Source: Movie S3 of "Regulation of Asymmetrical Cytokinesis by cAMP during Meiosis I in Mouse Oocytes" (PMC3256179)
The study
The authors collect oocytes from ICR mice, remove the surrounding cumulus cells, and culture them with drugs that raise intracellular cAMP (dbcAMP, a cAMP analogue, or IBMX, a phosphodiesterase inhibitor) or in DMSO control medium. They test what cAMP does during the first meiotic division, which normally yields a large oocyte and a small polar body.

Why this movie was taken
It is one representative example from live imaging of oocytes whose germinal vesicle had already broken down. The drug doses in this series were 0.6 mM dbcAMP or 1.0 mM IBMX; the caption does not say which treatment, if any, this oocyte received. Grey is differential interference contrast; red is DNA stained with Hoechst 33342. Single panel, 20x objective, one image every 15 min for about 22 h; the clock at upper left shows hours:minutes:seconds from the start of imaging. Parts of neighbouring oocytes are visible at the edges. No scale bar.

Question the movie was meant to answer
How do the chromosomes move during meiosis I in this oocyte, and whether, where and how does the cell divide?

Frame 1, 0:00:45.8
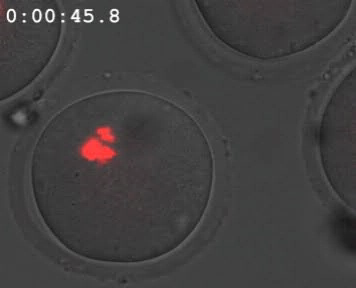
This is a fully grown mouse oocyte, stripped of its cumulus cells but still inside its zona pellucida, the glycoprotein coat forming the broad halo around it. In the follicle, high cAMP keeps protein kinase A active and CDK1 restrained, holding the oocyte in prophase I. When cAMP falls, CDK1 activates, the germinal vesicle breaks down and the chromosomes condense. Microtubules, nucleated without centrioles, then build a bipolar spindle around the bivalents. Actin normally carries this spindle to the cortex, so anaphase and an eccentric cleavage furrow discard one chromosome set in a tiny polar body while the egg keeps nearly all the cytoplasm. The experiment asks whether cAMP also matters after breakdown, for spindle positioning and division size.

This oocyte has resumed meiosis but not divided: no nuclear outline or nucleolus is visible, the cortex is smooth and round, and no polar body sits beneath the zona. Its Hoechst-stained chromosomes form a compact, irregular cluster with a smaller group beside the main mass, and no metaphase plate, which fits prometaphase I, probably with the spindle still assembling. The cluster already lies off-centre, but well short of the cortex; the germinal vesicle may simply have been eccentric, so this is not yet evidence of migration. The spindle itself is unlabelled, and the treatment remains unknown.

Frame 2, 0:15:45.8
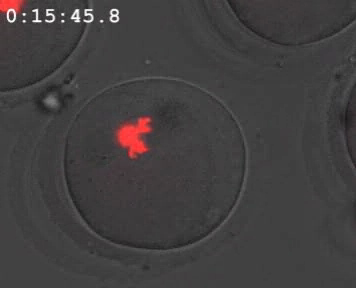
The chromosomes are being rearranged within their cluster while the cluster itself stays put, as expected if microtubules are starting to capture and push on the bivalents before a stable spindle axis exists. The smaller group now joins the main Hoechst-stained mass, and together they form a lobed crescent, open toward the oocyte's interior, with stubby projections that are probably individual bivalents or their arms. In other mouse oocytes, early prometaphase bivalents often spread around a growing microtubule ball before congressing, and this shape could be an early stage of that. A slight rotation or focus change could also make the two groups appear to merge, so one interval does not prove it.

The whole field shifted between frames. Measured against the oocyte's own outline, the chromosomes remain about as eccentric as before, so there is no sign of migration to the cortex. The cortex stays round and smooth, consistent with continuing prometaphase I.

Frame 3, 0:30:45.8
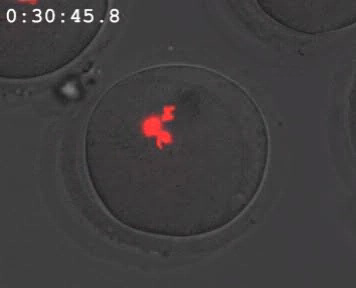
The bivalents are still being shuffled locally and have not congressed, so the oocyte remains in what looks like prometaphase I. The Hoechst-stained crescent persists, but its parts are now more distinct: a rounded main mass, a forked lobe on one side, and on the other a small X-shaped group held to the mass by only a thin bridge. That group may be one or two bivalents with their arms showing. I earlier read it as joining the main mass; its near-separation now suggests the merger was transient or partly an effect of viewing angle.

Probably microtubules are pushing and pulling on individual bivalents without yet holding them on a common axis. In mouse oocytes, stable kinetochore attachments come hours after breakdown, so this looseness is expected and says nothing yet about cAMP.

Relative to the oocyte's outline, the cluster has kept its eccentric position, and the cortex shows no bulge or furrow.

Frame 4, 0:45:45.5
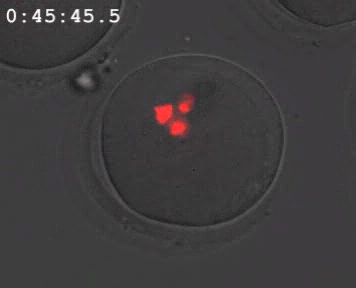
The bivalents have moved apart into three groups around a small chromatin-free space, as expected if a growing microtubule mass is pushing them outward before they congress. The Hoechst-stained crescent has broken up: the main mass is now compact and angular, the forked lobe has become a rounded clump almost free of it, and the small X-shaped group has lost its bridge. Measured against the oocyte's outline, the main mass has shifted slightly outward while the other two groups have barely moved, so this is local spreading rather than transport of the whole set to the cortex.

This strengthens the earlier idea of chromosomes arranged around a microtubule ball, though the microtubules are unseen. The smaller groups look blurred, so some bivalents probably lie at other depths, and focus may exaggerate the gaps. Three unequal groups and a smooth, unfurrowed cortex argue against anaphase; prometaphase I continues.

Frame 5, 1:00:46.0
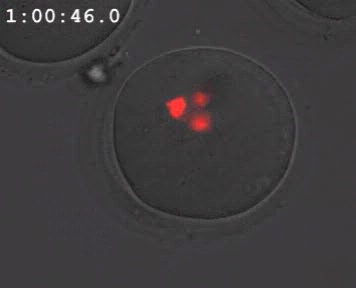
The bivalents are still spreading apart, now mainly because one group has moved away from the others. Relative to the oocyte's outline, the main Hoechst-stained mass has held its place, whereas the rounded clump has moved about 6% of the oocyte's diameter away from it, toward the oocyte's centre. The formerly X-shaped group has moved less, and a larger chromatin-free space now lies between the three.

This continued widening fits an expanding microtubule mass pushing bivalents outward, although the microtubules are unseen and a rotation of the whole cluster could contribute. Both smaller groups are dimmer and more blurred while the main mass stays sharp, so they have probably moved in depth; their fading need not mean DNA loss.

The spreading runs inward from a stationary main mass, so the slight outward shift noted earlier has not developed into migration toward the cortex. With no aligned plate and an unfurrowed cortex, the oocyte still looks like prometaphase I.

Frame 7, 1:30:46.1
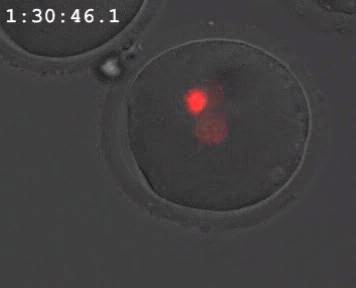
The bivalents still form separate groups rather than a plate, and at least two groups now lie well away from the main mass in depth, so prometaphase I probably continues with chromosomes spread in three dimensions. The formerly X-shaped group faded first and is now barely detectable, while the rounded clump has become a broad, dim, even disc. Such a disc is what a compact clump looks like out of focus; chromatin decondensing into a nucleus is a less likely alternative. The main mass has softer edges too, so focal drift contributes, and the fading cannot be read as DNA loss or as a measured movement.

Relative to the oocyte's outline, the main mass has shifted slightly inward and the clump's centre lies closer to the oocyte's middle. Tumbling of the whole cluster, or microtubules repositioning its parts, could both explain this. Neither suggests transport to the nearest visible cortex, though movement in depth remains possible. No furrow or polar body is visible.

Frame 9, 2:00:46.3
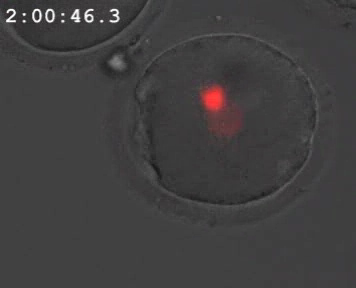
The oocyte has begun to come away from its zona, most visibly on the side nearest the main chromosome mass. The surface there became uneven at first, and is now a flattened, ruffled stretch with a small bulge at one end and pale material beneath the zona. Fainter creases have appeared on the opposite flank too, and the outline, constant until now, has narrowed by about 1–2%. In mouse oocytes the tight attachment to the zona is released shortly after ovulation is triggered (PMC5429605), so uneven release and slight shrinkage are the simplest explanation; local actomyosin contraction or a tilt of the oocyte could contribute. It is not a cleavage furrow: there is no deep ingression on either side, and the chromosomes show no anaphase separation.

Relative to the oocyte's centre, the main Hoechst-stained mass has moved inward by roughly 4–5% of the diameter, away from the ruffled side. It now lies closer to the dim clump in projection, so the spreading has partly reversed. Microtubules may be gathering the bivalents, but the clump remains out of focus and the third group is barely detectable, so rotation is equally plausible. Neither a plate nor cortical migration is evident.

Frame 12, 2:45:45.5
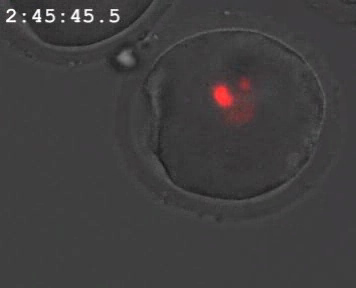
The bivalents are still changing position in three dimensions without forming a plate, so the oocyte probably remains in prometaphase I. A small Hoechst-stained body has appeared at the end of the interval, beyond the main mass on the side away from the flattened cortex. It is fairly sharp, so it has most likely risen into focus: perhaps the lost third group or a bivalent from the dim clump. Its return supports the view that the earlier fading reflected depth, not DNA loss.

The main mass has narrowed into an oval but kept its place relative to the oocyte's outline, while the dim clump has swung closer to it. Microtubules could be drawing the bivalents together, though rotation remains possible. There is no net migration to the visible cortex.

The ruffled cortex has smoothed into a straighter, flattened face without deepening, and nothing ingresses opposite. That suggests locally altered cortical tension or shrinkage from the zona, and still argues against cytokinesis.

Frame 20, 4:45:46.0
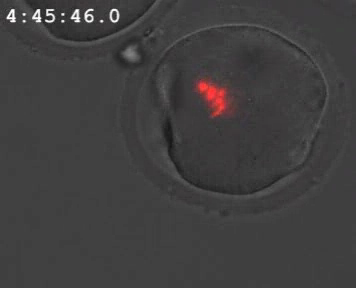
The bivalents have gathered into one irregular band, so the oocyte seems to be progressing from scattered prometaphase I toward congression. The compact main mass first split into lobes, then opened into a loose, ring-like group with one small outlier, and rearranged repeatedly into a beaded band whose separate beads are probably individual bivalents. The dim clump shrank as sharp chromatin increased, so its chromosomes probably joined this cluster, supporting depth rather than DNA loss. Microtubules are probably aligning the bivalents on a developing spindle, but the band is too ragged to call a metaphase plate, and tumbling could contribute.

Against the oocyte's outline, the main cluster has also moved roughly 8% of the diameter toward the flattened cortex, the first net approach. This could begin actin-driven spindle migration, although rotation could mimic it and the cortex has itself moved slightly inward. The far side has flattened too, making the oocyte angular, but the chromosomes remain one set, so these contours more likely reflect altered cortical tension or shrinkage than cytokinesis.

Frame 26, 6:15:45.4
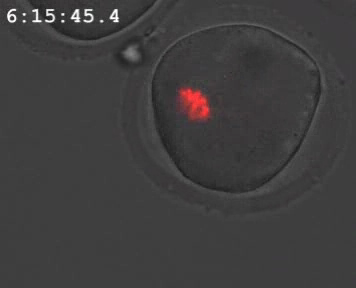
The bivalents are moving as one set toward the cortex nearest them, so the approach first suspected in the last note now looks more like real migration. Measured against that cortex, the centre of the Hoechst-stained cluster has closed from roughly 30% to 25% of the oocyte's diameter, mostly in the last half hour or so. Part of its larger displacement within the zona is the whole oocyte shifting the same way. Actin probably drives the unseen spindle outward, although rotation could still contribute.

The bivalents have also drawn together: the beaded band first broadened with a blurred fringe, then condensed into a compact, lumpy oval. This could be a metaphase plate seen obliquely, but no spindle axis can be inferred and no chromosome sets are separating.

The nearby indented cortex has rounded out and smoothed, while the far side has straightened, leaving the oocyte blunt-cornered. This reversal confirms that the earlier deformation was not a committed cleavage furrow; cortical tension is probably being redistributed.

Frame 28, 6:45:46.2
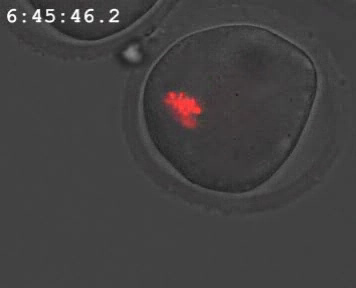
The bivalents have stopped closing on the nearest cortex: that cortex and the chromosome set have moved outward together, keeping a gap of roughly 24% of the oocyte's diameter. The oocyte has shifted toward the zona on this side and bulged slightly, while the far cortex followed less. The set is therefore a little more eccentric, but not nearer the membrane. This weakens my previous reading of steady migration. Actin could still be holding or pushing the unseen spindle, but a change in cell shape explains the displacement equally well.

Within the set, the compact oval has resolved into a sharp, beaded bar with a dimmer lobe on one side, and the bar has turned to lie more nearly toward the cortex. Probably most bivalents are near a common plate, seen as the spindle tilts, with the lobe at another depth or not yet aligned. The set has not separated and no furrow has formed, so late prometaphase I fits best.

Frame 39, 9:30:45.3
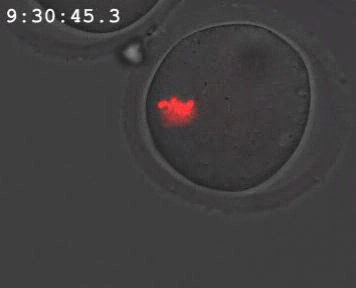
The bivalents have organised into a more coherent set, and the oocyte is probably passing from late prometaphase toward metaphase I. Early in the interval the bar opened into a rounded, ring-like array of separate beads, probably individual bivalents seen nearly face-on. In other mouse oocytes, bivalents form such a belt around the spindle before aligning. The array then closed into a compact mass and ended as a knobbly bar with a diffuse fringe on one side, as if a tilted plate were being viewed more obliquely. The bar points toward the nearest cortex, so the unseen spindle would not be pointing straight at it.

The set has also slowly approached that cortex, its centre closing from about 24% to 19% of the oocyte's diameter. Roughly a third of this comes from the cortex itself moving inward as the blunt-cornered oocyte rounds up, perhaps through evened-out cortical tension. The rest revives the case for actin-driven migration, though rotation could contribute. Anaphase and furrowing have not begun.

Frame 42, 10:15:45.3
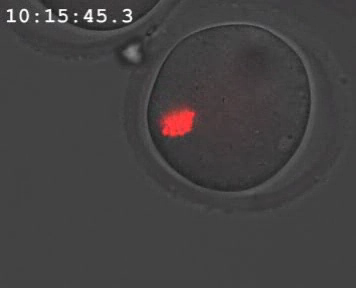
The bivalents now behave as one coherent plate-like set that is still turning, so the oocyte is probably in late prometaphase or early metaphase I without a settled spindle orientation. The Hoechst-stained bar first opened into a sharp mesh of beads, then closed into a compact slab, and its diffuse fringe switched to the opposite side. A tilted belt of bivalents swinging through a face-on view would do this. The earlier spindle direction inferred from the bar was therefore at best momentary.

The set has also slid steadily along the cortex by about 6% of the oocyte's diameter, while its distance from the nearest membrane stayed near 18–19%. Vesicles on the far side barely moved, so simple in-plane rotation of the oocyte is unlikely; actin or microtubule forces are probably shifting the unseen spindle, although rolling in depth remains possible. Cortical approach has paused, with no anaphase separation or furrow.

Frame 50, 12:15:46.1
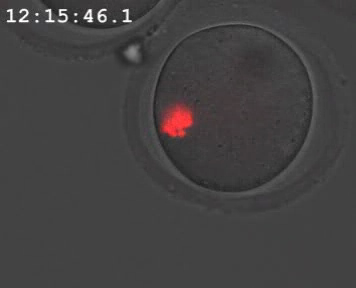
The oocyte's cortex is closing in on the bivalents, rather than the bivalents travelling to the cortex. The centre of the Hoechst-stained set now lies about 14% of the oocyte's diameter from the nearest membrane, down from 18%, yet the set has barely moved within the zona. The membrane beside it withdrew from the zona, mostly in the last 45 minutes, and straightened, while the opposite cortex edged outward. Redistributed cortical tension could cause this, and chromosomes close to the membrane can locally remodel cortical actin in other mouse oocytes. Alternatively, the oocyte may simply have shifted while its spindle held position.

The bivalents remain one set that repeatedly loosened into beads and closed again, ending as a rounded mass with a blurred far side and sharp knobs on the other, probably a tilted, still imperfect plate. There is no anaphase or furrow after 12 hours. The checkpoint may still be restraining anaphase, but the timing is not clearly abnormal: in this study's example of a normal meiosis I, the polar body appeared only at about 13:30, although a neighbouring oocyte divided near 8:45. Timing therefore does not identify the treatment.

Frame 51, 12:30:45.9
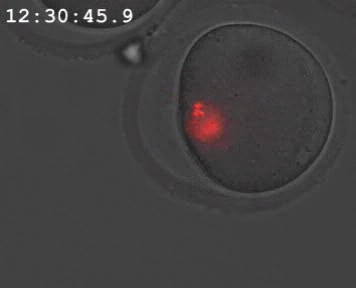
The oocyte has moved as a whole within its zona, carrying its chromosomes along, in much the fastest shift of recent hours. Both the cortex beside the bivalents and the opposite cortex moved the same way, by roughly 15% and 12% of the oocyte's diameter, while the zona stayed put. This opened a wide perivitelline space on the chromosome side. The gap between chromosome set and membrane did not shrink (about 16–17% of the diameter to the centre of the now broader set), so this is not spindle migration, and it favours a shifting oocyte as the explanation for the earlier membrane withdrawal. The chromosome-side cortex also flattened. Contraction there could displace the cell, as could a protrusion pushing against the zona at another depth, but no polar body is visible.

The Hoechst-stained set has changed from a sharp mass to a broad, dim disc with a small beaded group at its edge. Rolling of the oocyte would put most bivalents out of focus and leave one or two sharp. Anaphase along the viewing axis could look similar, so division may be starting, but neither separated sets nor a furrow can be identified.

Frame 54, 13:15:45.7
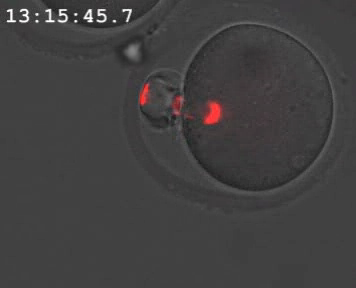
The oocyte has entered anaphase I and is extruding its first polar body, at the cortex nearest the chromosomes. A low bulge containing a small Hoechst-stained group appeared first, within 15 minutes. It had swelled into a rounded body by the next image, and now measures roughly a third of the oocyte's diameter. Anaphase spindle elongation probably pushed one set outward while an actomyosin ring pinched the cortex around the midzone. The division is therefore strongly unequal, leaving the oocyte nearly all the cytoplasm. The dim disc in the last note was probably anaphase starting in a tilted spindle.

Segregation looks imperfect. One set lies flat against the polar body's far membrane and the other forms a compact crescent in the oocyte, but a third group sits at the neck with a thin strand trailing inward. These are probably lagging chromosomes or a chromatin bridge, which could cause aneuploidy or hinder abscission; whether the neck has sealed is unclear. The oocyte has meanwhile rounded up, as if cortical tension had evened out.

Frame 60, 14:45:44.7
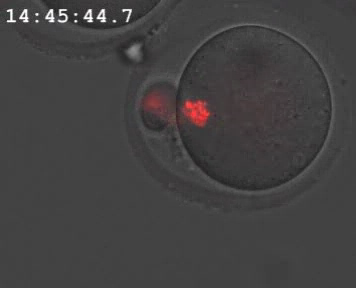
The oocyte has probably passed from telophase I toward meiosis II, without rebuilding a nucleus. Its retained Hoechst-stained crescent loosened into an open ring of separate beads, probably still-condensed dyads, then closed into a knobbly cluster. CDK1 reactivation normally keeps chromosomes condensed while a second spindle forms. This cluster is not yet a clear metaphase II plate.

The set also moved toward the polar body: its distance from the cortex fell from roughly 20% to 13% of the oocyte's diameter, mostly within the step to 14:00, then held. Collapse of the anaphase spindle could let it recoil; cortical actin may now hold it there.

The neck group stayed on the polar-body side. It brightened to about twice its 13:15 signal by 13:45, then faded back, and its inward strand is gone, so lagging chromosomes probably entered the polar body rather than leaving a lasting bridge. The distal set did the opposite: it almost disappeared at 13:45–14:00 and had returned as a diffuse glow by 14:45. That recovery fits chromatin rolling through depth better than loss of DNA, though some decondensation is possible. The oocyte's outline now crosses the neck unbroken, so cytokinesis looks nearly complete; abscission remains unproven.

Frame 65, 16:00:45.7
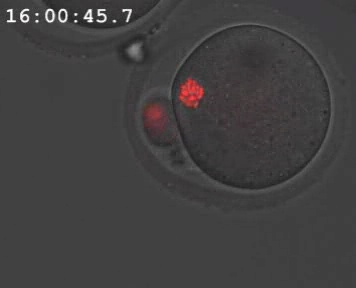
The oocyte is probably assembling its meiosis II spindle: its retained chromosomes have stayed condensed and opened from a knobbly cluster into a rounded rosette of separate beads, likely dyads. A plate viewed along the spindle axis would look like this, with the spindle parallel to the nearby cortex as is usual in mouse metaphase II, but the unseen spindle leaves late prometaphase II equally possible.

The set has also slid steadily along the cortex by about 12% of the oocyte's diameter, still roughly 12–13% from the membrane, while the polar body drifted the opposite way. Simple in-plane rotation would carry both together, so cortical actin may be holding the chromosomes close while they travel; rolling in depth remains possible.

The polar body has become oval. Its DNA stays diffuse, either out of focus or decondensing, and a small spot appeared briefly away from the main signal, supporting entry of the neck group. No chromatin visibly bridges the cells, and their drift suggests a loose or severed connection, though abscission is unproven.

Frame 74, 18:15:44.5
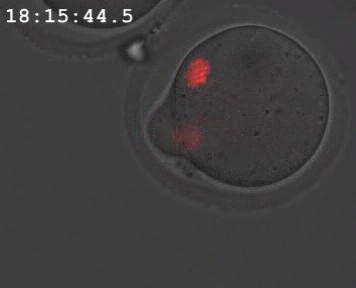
The first polar body is merging back into the oocyte, reversing the unequal division. Between 18:00 and 18:15 the boundary between the cells disappeared, leaving one continuous outline that curves smoothly from the oocyte onto a broad shoulder where the polar body had been. Cytoplasmic bridge reopening after incomplete abscission, or membrane re-fusion, could explain this; the membranes are unlabelled, so the two cannot be told apart. No partition can be made out across the base of the shoulder: the faint straight line there is an image-compression edge. Mere overlap of two cells would not give this single, concave-flanked outline. My earlier reading of a severed connection now looks doubtful.

Beforehand, the polar body's Hoechst-stained DNA sharpened, split into lobes and shifted toward the oocyte, leaving a few small spots, probably single chromosomes or fragments, on the far side. By 18:00 its main mass already overlapped the oocyte's outline. The sharpening makes focus likelier than decondensation for the earlier blur.

The retained set stayed condensed as a beaded rosette, then became a tilted oval. It kept sliding along the cortex away from the polar body, by about 13% of the diameter, still about 12% from the membrane. It is probably still held in meiosis II. If merging completes, the egg would hold both chromosome sets.

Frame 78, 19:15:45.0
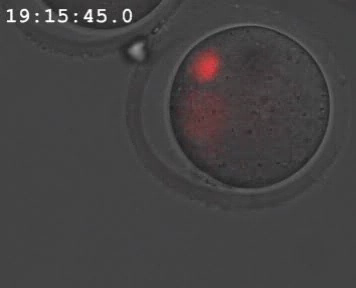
The oocyte has very probably reabsorbed its first polar body, so both products of meiosis I now appear to share one cytoplasm. The remaining shoulder vanished within 15 minutes, by 18:30, leaving a round cortex and an empty perivitelline space where it had been. Once cytoplasm is continuous, cortical tension would draw such a bulge into a sphere. The alternative, a polar body slipped above or below the oocyte, is now less likely: no second outline shows through the cytoplasm, whereas a polar body lying over another oocyte in this study is plainly visible. Size cannot decide it, because so small a body would widen the egg by less than 1%.

The former polar-body DNA remains visible but has roughly doubled in width and dimmed, while its projected separation from the retained set fell from about 40% to 31% of the oocyte's diameter, mostly after 18:45. Cytoplasmic granules stayed sharp, so the whole field has not lost focus; the DNA has probably moved in depth, although decondensation remains possible. The retained set stays compact near the cortex, now about 15% of the diameter away, with its beads softened, probably by rolling. No nucleus or new furrow is visible, so meiosis II arrest remains likely.

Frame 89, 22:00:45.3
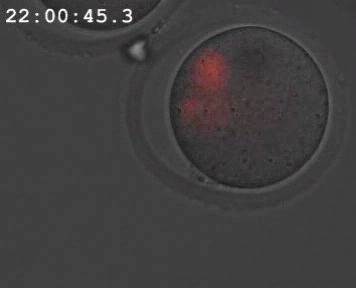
The egg probably remains held in meiosis II with its first division undone. Its cortex stayed round for nearly three hours, with no returning polar body, second furrow or nucleus, and no second outline showed through the cytoplasm. That persistence strengthens reabsorption, although without a membrane label a body hidden above or below the egg cannot be ruled out completely.

The two chromatin masses are converging, in steps rather than steadily. Their projected separation fell from roughly 31% to 26% of the egg's diameter by 19:30, widened slightly to 28–29%, then closed to about 23% in the last 45 minutes, and their Hoechst signals now overlap. At about 20:30 a small chromatin body came into focus near the cortex, probably a chromosome or fragment from the former polar body. It then moved along and away from the cortex, toward the retained set, by about 16% of the diameter, mostly after 21:15. In shared cytoplasm, microtubules or actin flow could gather these chromosomes, but rolling in depth could also produce the convergence.

The retained set softened and broadened, mostly late, and lay slightly deeper, about 15% and then 16–17% of the diameter from the cortex. Its summed signal did not fall, so movement in depth or decondensation is likelier than DNA loss. If fusion is real, the egg keeps both chromosome sets; this alone does not reveal the treatment.

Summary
After germinal vesicle breakdown, a mouse oocyte normally gathers its bivalents on a spindle. Actin brings that spindle near the cortex, and eccentric cytokinesis discards one chromosome set in a polar body. Here the Hoechst-stained bivalents began as an off-centre cluster, spread into separate groups by 0:45–1:30, and formed a ragged band by 4:45. From then until 12:15 they were probably congressing, repeatedly opening and closing as one set. Their distance from the nearest cortex fell from about 30% to 14% of the oocyte's diameter, partly because the cortex itself moved. After the whole oocyte shifted at 12:30, anaphase and polar-body extrusion followed within 45 minutes, with chromatin lagging at the neck. The retained chromosomes stayed condensed, probably entering meiosis II. At 18:15–18:30 the polar body merged back, as far as the outline can show, and the two chromatin masses converged, in projection, from about 40% to 23% of the diameter by 22:00. Spindle, actin and membranes were unlabelled, so the forces are inferred.

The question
The movie answers much of this. Where and how the oocyte divides is clear: 12:45–13:15 shows one strongly unequal division at the cortex nearest the chromosomes, yielding a polar body about a third of the oocyte's diameter, with lagging chromatin. The path there is less clear. Chromosomes approached this cortex between 4:45 and 12:15, but oocyte shifting, shape change and possible rolling prevent a clean measure of spindle migration. The division very probably did not last: at 18:15 a single continuous outline enclosed oocyte and former polar body, by 18:30 it was round, and no second outline showed afterwards. A polar body hidden above or below the egg is unlikely but not excluded. The timing of division, about 13 hours, resembles this study's example of a normal meiosis I. One oocyte of unknown treatment cannot show what cAMP does.

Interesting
1. The polar body returned about five hours after extrusion. Incomplete abscission or membrane re-fusion could leave an egg with both chromosome sets. I am confident of the merging, less so of its mechanism; the reabsorbed volume would enlarge the egg too little to confirm it. Membrane dye with z-stacks, and a cytoplasmic tracer injected after extrusion, would test continuity.

2. Chromatin lagged at the neck from 13:00 and stayed there for about an hour. Its presence is clear; a link to later merging is a guess. In other mammalian cells, unresolved chromatin in the bridge can end in furrow regression (PMC8699595). Imaging labelled kinetochores and midbody, then comparing merging in oocytes with and without laggards, would test this; chromosome spreads would count chromosomes.

3. The cortex ruffled, flattened and recovered between 1:45 and 9:30, hours before anaphase, without furrowing. The oocyte's outline began to narrow at the same time, by about 3% in diameter at 4:45 and 8% at 12:15, so uneven release from the zona with shrinkage is the simplest cause; mouse oocytes normally release this attachment shortly after ovulation is triggered (PMC5429605). Early, mispositioned actomyosin contraction is possible but less supported. Live actin and myosin reporters, volume measurements and mild myosin inhibition, compared between DMSO and cAMP-raising drugs, would test it.

